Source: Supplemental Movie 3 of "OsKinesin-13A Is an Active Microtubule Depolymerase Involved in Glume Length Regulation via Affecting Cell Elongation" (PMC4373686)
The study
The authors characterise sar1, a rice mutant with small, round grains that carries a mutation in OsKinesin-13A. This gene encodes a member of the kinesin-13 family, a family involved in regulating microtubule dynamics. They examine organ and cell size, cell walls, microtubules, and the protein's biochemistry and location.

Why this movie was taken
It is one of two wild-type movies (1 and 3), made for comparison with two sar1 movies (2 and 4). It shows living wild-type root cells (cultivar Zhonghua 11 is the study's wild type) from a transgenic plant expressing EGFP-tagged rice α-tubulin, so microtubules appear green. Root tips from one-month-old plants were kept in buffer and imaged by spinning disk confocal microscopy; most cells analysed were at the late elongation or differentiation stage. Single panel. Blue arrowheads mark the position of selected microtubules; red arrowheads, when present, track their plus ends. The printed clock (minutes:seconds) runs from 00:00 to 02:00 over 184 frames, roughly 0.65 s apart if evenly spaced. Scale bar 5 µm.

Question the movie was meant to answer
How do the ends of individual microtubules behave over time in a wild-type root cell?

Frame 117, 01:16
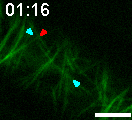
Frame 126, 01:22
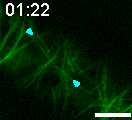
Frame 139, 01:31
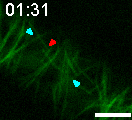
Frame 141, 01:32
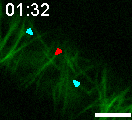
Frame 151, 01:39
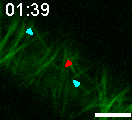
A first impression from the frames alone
A gap opens in the followed microtubule at a crossover before its shrinking end gets there. Seen: between about 01:23 and 01:31 the lattice fades where it crosses the steep strands, and the gap spreads toward the lower arrowhead. The stretch from those strands to the bright bundle is still present then, and the far end only begins to retreat at about 01:27 to 01:29. Established: plant microtubules can be cut by katanin at crossovers, and a newly exposed plus end usually shrinks. Inference: severing and catastrophe at the far end may have hit the same polymer within a few seconds of each other. That could be coincidence, or a regional change such as a shift in severing or stabilising proteins. The notes report the gap but do not discuss this near-coincidence. Haze and crowded strands make a focus change a real alternative.

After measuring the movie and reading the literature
A microtubule breaks in two where it crosses others
In one living rice root cell, the single filament the authors were following develops a gap where it crosses other filaments at about the moment its far tip starts to shrink, so the tip later meets the edge of a gap rather than an intact filament.

What could not be tested comes first. There is no katanin marker, mutant or raw stack, and this is one event on one microtubule in one cell. The cutter is unidentified, and a link between the gap and the far end's catastrophe is untested.

The followed microtubule runs from near the lower-right bundle, across steep strands, past the bright bundle and towards the upper arrowhead. I straightened the movie along it and subtracted local background.

The gap is seen clearly. From about frame 128 (1:23-1:24) the lattice beside the crossing disappears, and the edge moves towards the lower arrowhead at 9-11 um/min, near the shrinkage rate in the paper's Table 3. The other edge barely moves. The upper piece persists until its far end, retreating at 15-16 um/min, arrives at frames 152-158. Contrast in the gap falls from about 19 to 2-4, while the same microtubule on either side is kept. Earlier comparisons never fall by more than 2.4, and 0 of 73 overlapping samples on other linear features lose as much. Against this, flanks and some neighbouring areas dim or soften modestly, and the upper piece weakens slightly near the gap. These changes are too small and too late to explain it.

A fast edge and a near-stable edge are what severing leaves. The nearest paper opened, PMC8211667, describes that sequence at katanin-marked crossovers in Arabidopsis. Calling this severing is inference, about 75%. The main rival is two microtubules meeting at the crossing. The followed end starts there in frame 1, beside lattice already present; no lateral offset or second end is visible, but resolution cannot exclude it.

The far end's catastrophe follows the gap by 2.6 s, with an interval of about -0.3 to 3.9 s, so even the order is not certain. At 0.78 catastrophes/min the chance is about 10%, and the pair was picked afterwards. The tip had already slowed near other strands. Tracked microtubules in the other movies show the gap in 0 of 3, a weak test.

Fig 6C is this movie. It marks the catastrophe but no gap. By my mapping its 105 and 120 s arrowheads sit on the lower piece, so one trace may join two different ends. That says nothing about the published averages.

Verdict: a real gap, most simply ordinary severing; the coincidence stays unproven.

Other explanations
1. Two microtubules meeting or overlapping at the crossing, about 18%. For: the followed plus end starts at S~37 in frame 1, with lattice already present at S38-47 (contrast 16-21). Against: that lattice would have needed a paused end for about 80 s; no second end and no lateral offset is seen. Offset within resolution cannot exclude it.
2. Local focus change, about 4%. For: modest local dimming and softening. Against: neighbouring segments keep contrast, loss is ordered along the polymer, and 0 of 73 other linear samples behave like it.
3. Masking by strand haze, about 3%. Against: the line stayed visible in the brightest haze, frames 110-127.
4. A regional change or mechanical coupling producing both cut and catastrophe: an add-on to severing, about 10%; 1 event, untested.

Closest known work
Nearest: PMC8211667 (opened by passages). Arabidopsis: katanin gathers at crossovers, the microtubule is severed, the new plus end shrinks rapidly and the new minus end slowly about 5.4 s later. Same geometry and asymmetry. Left as new here: only one unlabelled instance in wild-type rice root, and its unproven coincidence with distal catastrophe, which the returned passages do not discuss.
PMC5443160 (opened by passages): crossover severing in Arabidopsis, zero in ktn1-2; plus-end shrinkage 18.7, minus-end 1.39 um/min.
PMC10095862 (opened by passages): review; lagging halves depolymerise from the new plus end, CLASP can allow regrowth.
PMC10756542 (opened by passages): SPIRAL2 stabilises new minus ends.
Not opened: PMC4715342, encounter-based catastrophe (opening only); PMC11439384, rice tubulin vector (opening only); PMC6314540 unavailable.

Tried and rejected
Focus or bleaching as the cause: rejected despite some local dimming. Gap made by the far shrinking end: rejected; it reaches S~34 only at frame 158, about 30 frames later. Near-instant loss of the whole stretch, my first impression: rejected; steps are ordered over about 10 frames. Regrowth on the original path as proof of rescue: not accepted. Lateral offset as a sign of two polymers: looked for, none found. Recurrence: 0 of 3.

